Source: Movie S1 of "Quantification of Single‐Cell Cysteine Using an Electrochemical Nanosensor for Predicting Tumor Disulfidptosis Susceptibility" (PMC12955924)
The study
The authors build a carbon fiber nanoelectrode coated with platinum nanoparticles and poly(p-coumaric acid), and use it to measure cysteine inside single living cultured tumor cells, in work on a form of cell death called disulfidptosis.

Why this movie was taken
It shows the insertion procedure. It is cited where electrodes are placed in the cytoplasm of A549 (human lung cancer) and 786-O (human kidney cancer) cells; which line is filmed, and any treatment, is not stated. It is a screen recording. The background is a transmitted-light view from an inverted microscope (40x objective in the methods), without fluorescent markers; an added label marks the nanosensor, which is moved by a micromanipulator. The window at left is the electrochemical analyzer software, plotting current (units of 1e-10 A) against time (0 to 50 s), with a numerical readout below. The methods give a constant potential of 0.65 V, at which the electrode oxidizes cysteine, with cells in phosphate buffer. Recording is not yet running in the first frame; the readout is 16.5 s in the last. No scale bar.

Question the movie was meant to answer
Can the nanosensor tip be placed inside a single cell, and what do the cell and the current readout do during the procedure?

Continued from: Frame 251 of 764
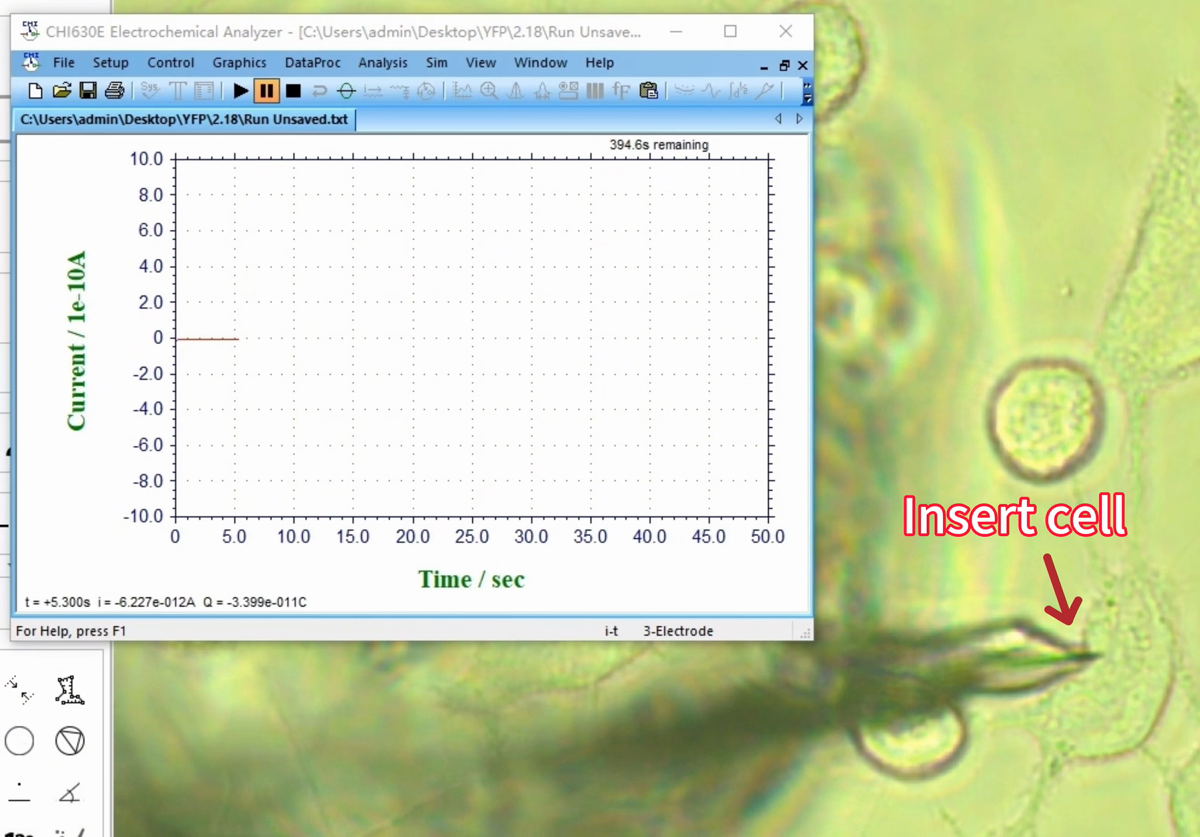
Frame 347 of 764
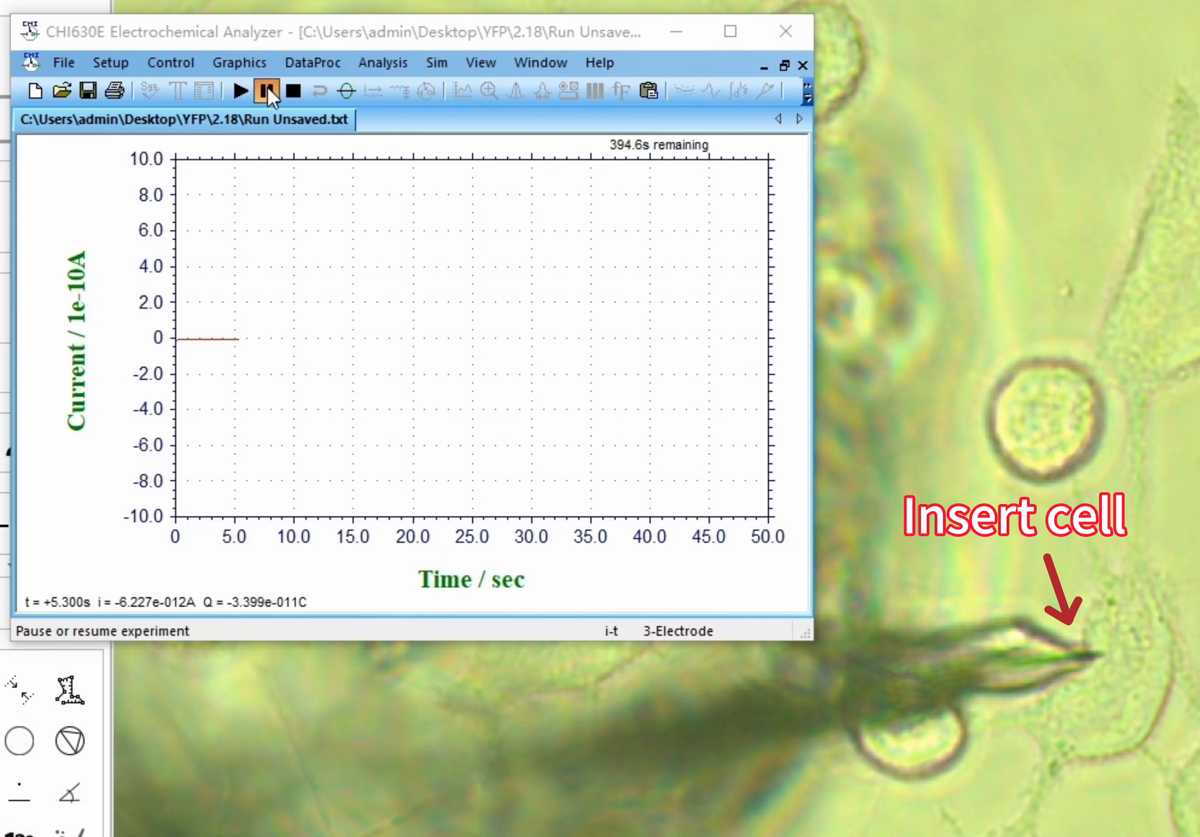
The target cell now sits through a pause of nearly 4 s with the nanosensor held almost still, and it stays deformed. The dent beside the shaft and the outward bulge of the far edge persist. The far edge relaxes by less than a tenth of its displacement, and granules and processes hold close to their new positions. Cell and shaft are therefore close to mechanical balance, with the cell still carrying load.

A clean puncture with free slip would be expected to let the margin spring back along the shaft, and that does not happen here. The sustained shape fits a membrane gripping the shaft after puncture, a stable unpunctured dimple, or a tip pressing down on the cell; it cannot choose among them. The lack of blebbing or swelling argues against a large leak. In other cells, active resealing is driven by calcium entering through the wound (PMC9527316); if this phosphate buffer lacks calcium, a seal would probably rely more on the membrane fitting passively around the shaft.

The recording is still frozen at 5.3 s, but the pointer now rests on the pause/resume button, so the operator is probably about to test for cytosolic thiols. With the tip settled, movement should disturb that signal less, although renewed electrode charging could still confuse it.

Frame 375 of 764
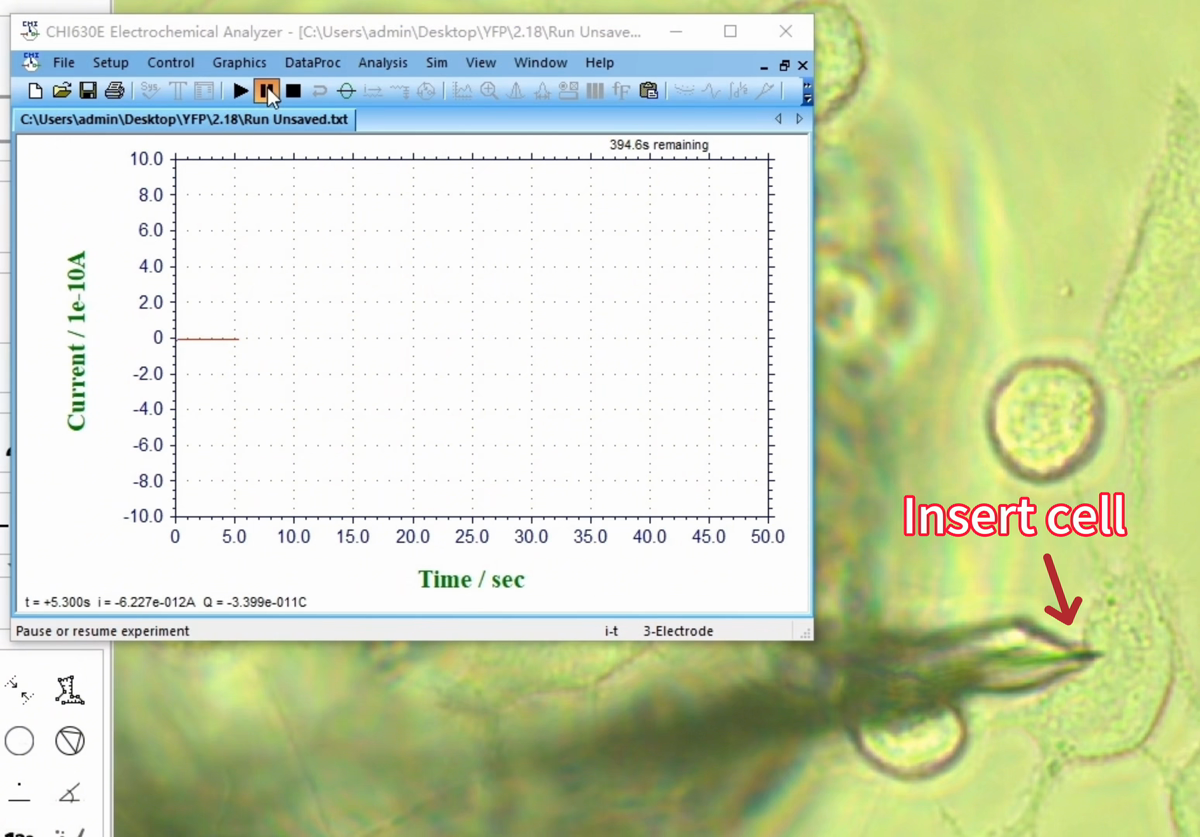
The target cell did not visibly change, and the nanosensor stayed still, with the margin beside its shaft still dented and the far edge still bulging. Granules and processes hold their positions, and there is no recoil, swelling or blebbing. This extends the apparent mechanical balance by only about a second, judging from the earlier pace of the recording clock. It can argue against a fast collapse or a large leak, but not against slow loss of cytosol around the shaft.

The recording remains paused at 5.3 s and 6.2 pA in magnitude, with the pointer still on the pause/resume button. Cytosolic cysteine is therefore still unmeasured, and a sealed puncture, a narrow dimple and a tip pressing on top of the cell all remain possible.

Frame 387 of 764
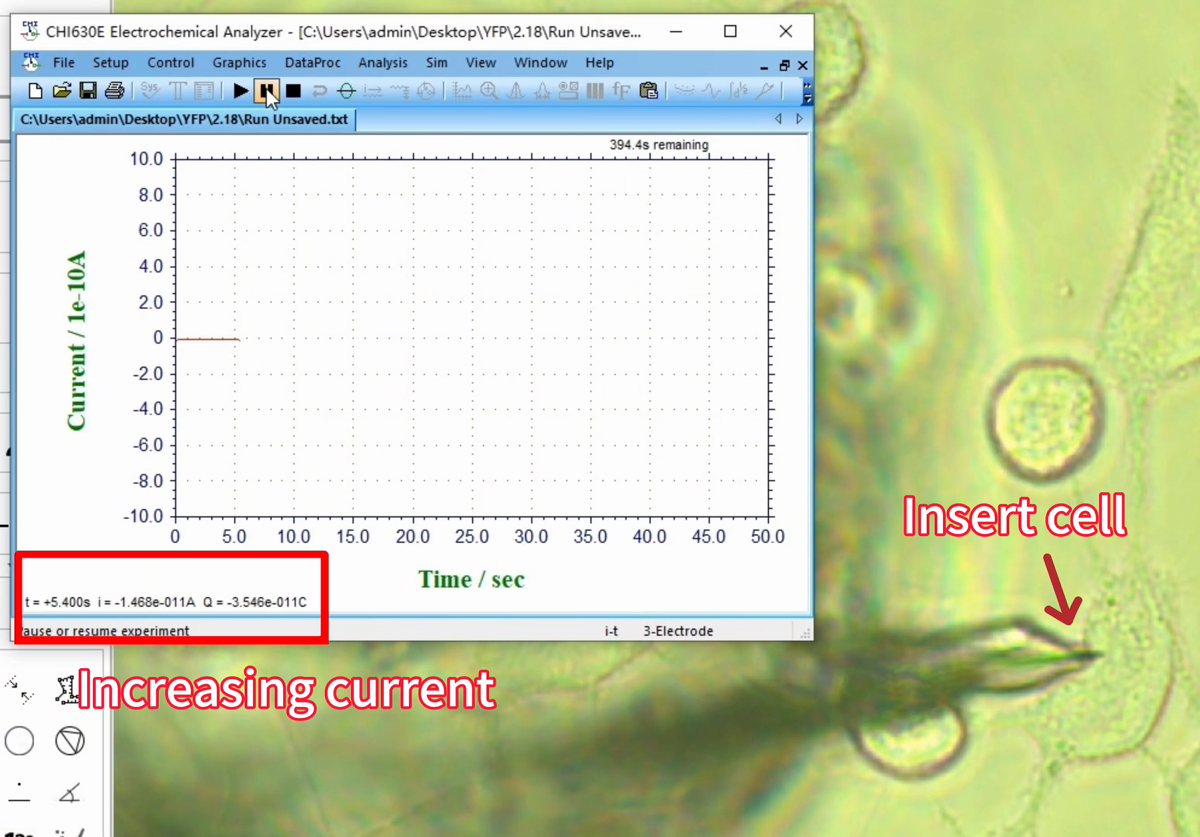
The nanosensor gives its first reading since the tip advanced into or over the target cell, and its current has grown from 6.2 to 14.7 pA in magnitude, in the same direction as before. If the membrane has been pierced, the extra current could be cytosolic cysteine giving up electrons at the electrode, perhaps with other oxidizable molecules such as ascorbate contributing.

The authors' "Increasing current" label rests on a single new sample, at 5.4 s, with the charge readout rising by just what one 0.1 s sample at this current would add. It is comparable to the roughly 10 pA seen just after the original start, so renewed surface charging on resumption remains a strong alternative. Charging should decay within about a second, whereas thiol oxidation should hold a raised plateau above the earlier baseline.

The cell itself did not visibly change, and the tip has not moved, so the jump does not coincide with a new puncture or collapse.

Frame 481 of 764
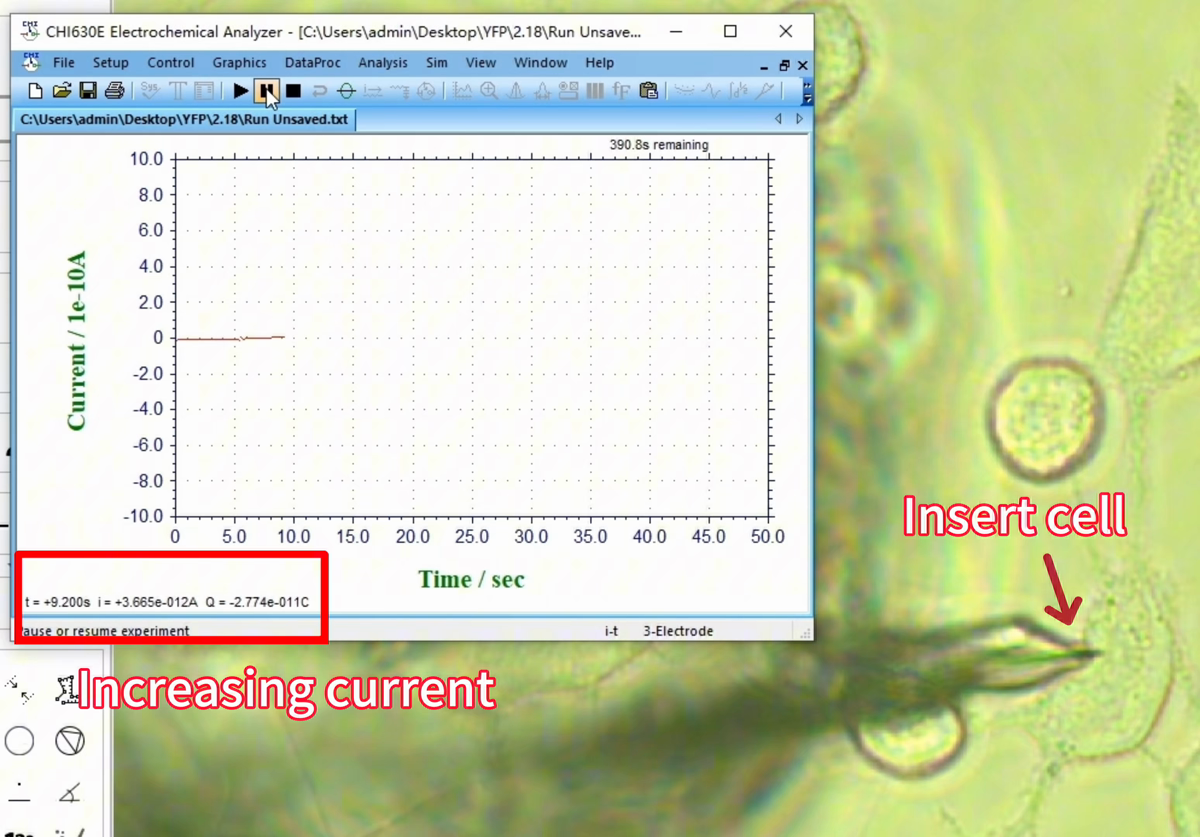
The larger negative current seen on resumption did not last. Over the next 0.6 s the readout jumps erratically, from -14.7 pA to -2.0, -4.4 and then +4.5 pA, before settling at +1.1 pA at 6.1 s. Surface charging should decay smoothly in one direction, so this swinging probably includes electrical disturbance as the circuit restarts, and none of it is good evidence of thiols. The current then climbs slowly to +3.6 pA at 8.5 s, dips to +3.0 pA at 9.0 s and recovers to +3.7 pA at 9.2 s.

Compared with the negative baseline before the advance, this is a shift of about 10 pA. If positive means oxidation, it could report cysteine reaching the electrode through a pierced membrane, but the earlier negative baseline then needs a reduction or an offset. With the opposite convention, membrane or protein covering the surface could bring the current only to zero, so the positive values would need one instead. Either way, an electronic offset is probably part of the reading.

Small thiols should diffuse across a few micrometres of cytosol in well under a second, so the slow climb probably reflects a changing seal, surface conditioning or drift. The tip also creeps sideways by about 1% of the round neighbour's diameter as the current climbs. The target cell stays dented and bowed but shows no visible rupture or further insertion.

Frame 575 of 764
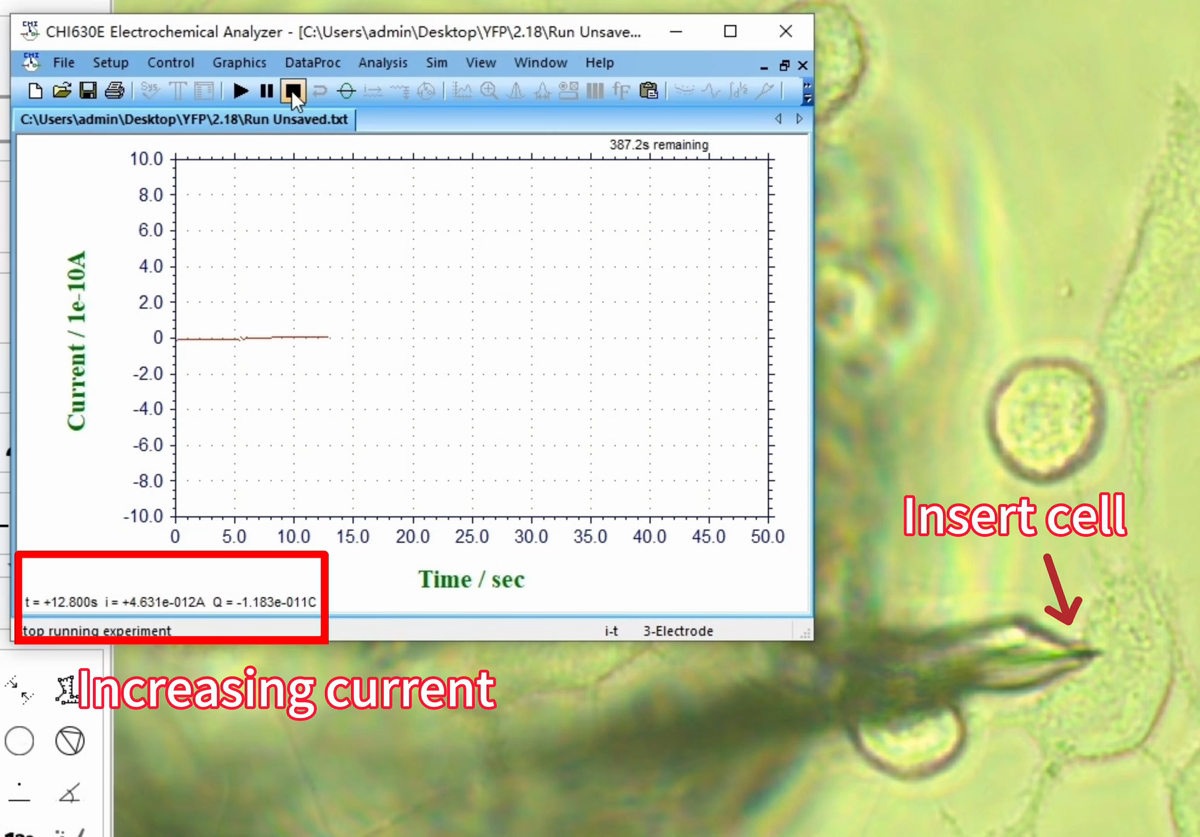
The nanosensor current levels off while the target cell stays intact. It climbs from +3.7 pA at 9.2 s to +4.5 pA at 11.0 s, then wavers between about 4.4 and 4.8 pA until 12.8 s. A lasting shift of about 11 pA from the pre-advance baseline is no longer easily explained by simple recharging. If positive means oxidation, it fits cytosolic thiols arriving as fast as they are consumed, but a stable electronic offset could also level off. The tip's slow sideways creep stops over the same few seconds, so a contact that changed slightly as the tip moved is another possible cause.

If the whole shift were one-electron cysteine oxidation, these 3.6 s would use about 0.4 fmol. That is comparable to the free cysteine in a few-picolitre cell at an assumed 100 µM, and more than the roughly 0.006-0.15 fmol per cell reported for thiols in cultured leukaemia cells (PMC8072558). A level current would then probably need replenishment, contributions from other molecules such as glutathione, or a source that is not thiol at all.

The tip does not advance, and the cell stays dented without swelling, blebbing or retraction, arguing against a large leak but not proving entry.

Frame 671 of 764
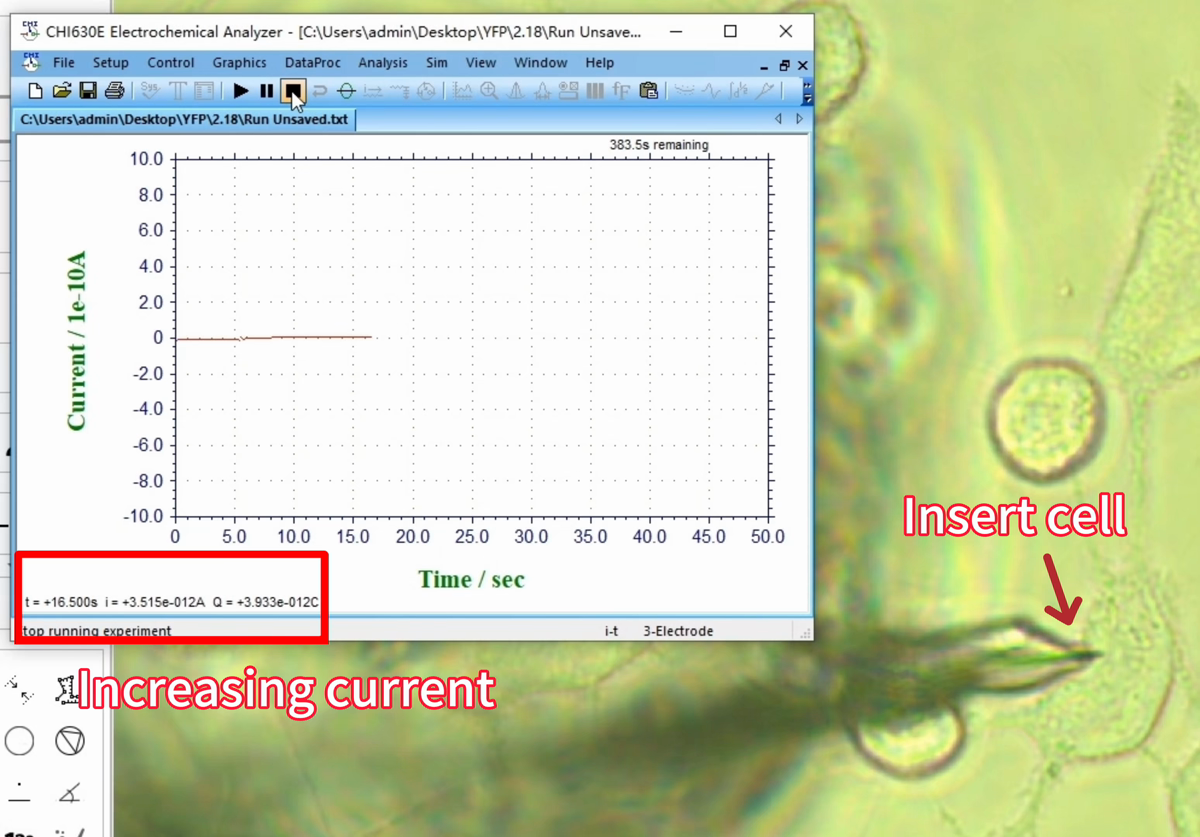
The nanosensor signal is now fading while the target cell stays intact. The current eases from +4.6 pA at 12.8 s to +4.2 pA at 15.4 s, then falls faster to +3.5 pA at 16.5 s, beneath the authors' standing "Increasing current" label. It remains about 10 pA above the pre-advance baseline.

If positive means oxidation, the cell's free thiols may be consumed faster than they are replenished, or oxidation products and protein may be fouling the platinum. Simple local depletion would normally slow with time, so the steepening fits it poorly. Meanwhile the tip creeps back by about 1.5% of the round neighbour's diameter, reversing the drift that accompanied the rise, so a contact or seal that changes with tip position could explain both phases. The match could also be chance, because both signals vary slowly, and electronic drift remains possible.

The cell stays dented beside the shaft and bowed on its far side, and its granular cytoplasm and processes hold. The fall therefore does not coincide with visible withdrawal, swelling or collapse, and entry into the cytoplasm remains plausible but unproven.

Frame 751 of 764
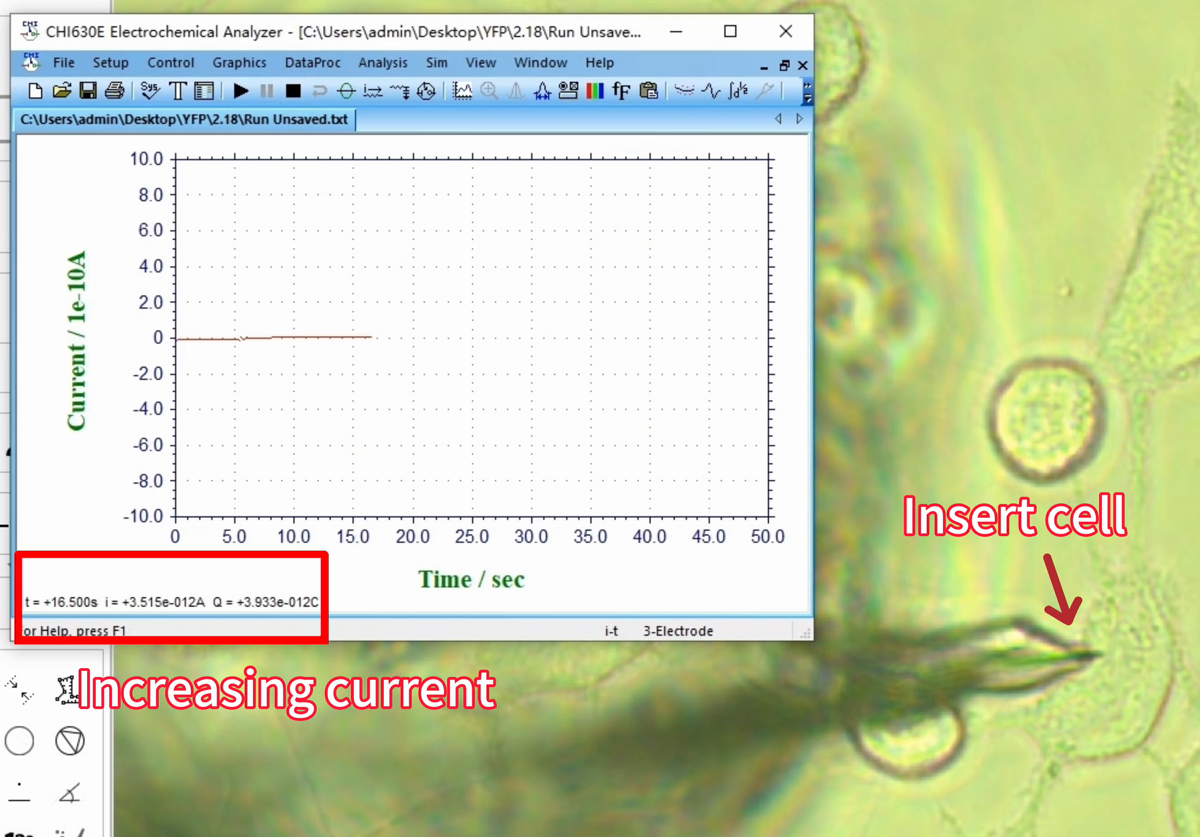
The target cell did not visibly change, and measurement has ended with the nanosensor still in or over it. The clock stays at 16.5 s and +3.5 pA, and the analyzer then returns to its idle state, so the late fall in current was cut off and cannot be separated into thiol depletion, electrode fouling, changing contact or drift. If the potential is now off, cysteine oxidation has probably ceased and the cell could rebuild its pool, but nothing here would report it.

The final net charge, about +3.9 pC, is not a count of oxidized cysteine, because the negative baseline cancels most of the later positive current.

The cell is still dented beside the shaft and bowed on its far side, so it has carried this load to the end. Its granular cytoplasm and processes remain intact, without gross rupture. The lasting current shift fits cytosolic access, but neither entry nor cysteine as its source is proven, and withdrawal and longer survival are not shown.

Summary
Tumor cells keep a cytosolic cysteine pool, known from other work to be fed by cystine import and NADPH-dependent reduction. To sample it, the nanosensor must cross the membrane and cortex without opening a large leak, then oxidize thiols reaching its platinum surface.

The target cell stayed spread, with the tip at its margin, while the pre-advance current settled near -6 pA by 5.3 s on the recording clock. Recording was then paused. Between frames 235 and 251, in well under a second, the tip advanced over about 40% of the cell's original width. The cell yielded: its near margin was carried inward beside the shaft, its granules shifted, and its far edge bulged outward by about 8% of a round neighbour's diameter. This deformation lasted to the end, without visible rupture.

On resumption, the current swung erratically between -14.7 and +4.5 pA for 0.6 s, probably partly electrical disturbance, and reached +1.1 pA at 6.1 s. It rose to about +4.4 to +4.8 pA at 11.0-12.8 s, then fell to +3.5 pA at 16.5 s, when recording ended. The cell showed no blebbing or retraction throughout. The lasting shift fits access to cytosolic thiols, but also an offset, drift or changing contact. Surface coverage alone could not reverse the sign.

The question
The movie answers the question partly. Frames 239, 247 and 251 clearly show the tip advancing within the cell's outline and the cell deforming around it, and frames 251 to 751 show the cell holding that deformed shape. Entry is plausible, but a top-down view cannot separate a puncture with the membrane gripping the shaft from an unpunctured dimple or a tip pressing on the cell. Easy sliding over the edge is less likely, because the push reached the far side. In other work, puncture is recognized by a sudden drop in force (PMC9961200), which is not measured here.

Frames 387 to 751 show that the current changed after the advance, with a shift of about 10 pA. However, the crossing fell within the pause and polarity is not stated, so the change cannot be tied to membrane entry or to cysteine. Withdrawal and later survival are not shown.

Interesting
1. The current rises over several seconds, levels off, then declines, while the tip creeps sideways by about 1.5% of a round cell's diameter, stops and creeps back. A seal or contact that changes with tip position could explain this, as could thiol depletion, fouling or electronic drift. I am sure of the time courses, not of a causal link; similar creep outside the cell, before the pause, left the current steady. Continuous recording through entry and withdrawal, deliberate small tip movements, cysteine calibration before and after, and a thiol blocker or cystine-import inhibitor would test it.

2. The cell stays bowed for the rest of the movie instead of springing back around the shaft. The deformation is certain, because neighbouring edges do not move; its meaning is not. It could be a membrane gripping the shaft, an unpunctured dimple or pressure from above. Membrane and actin labels with confocal side views would separate these, and a cell with weakened actin should bow differently.

3. A fine strand joins the round cell near the target's upper end to the target. It may be a process of the target or a retraction fibre of a mitotic or detaching cell. Confidence is low to moderate. DNA imaging and a viability dye would distinguish these states, and nanosensor measurements matched to them could show whether thiol levels differ.

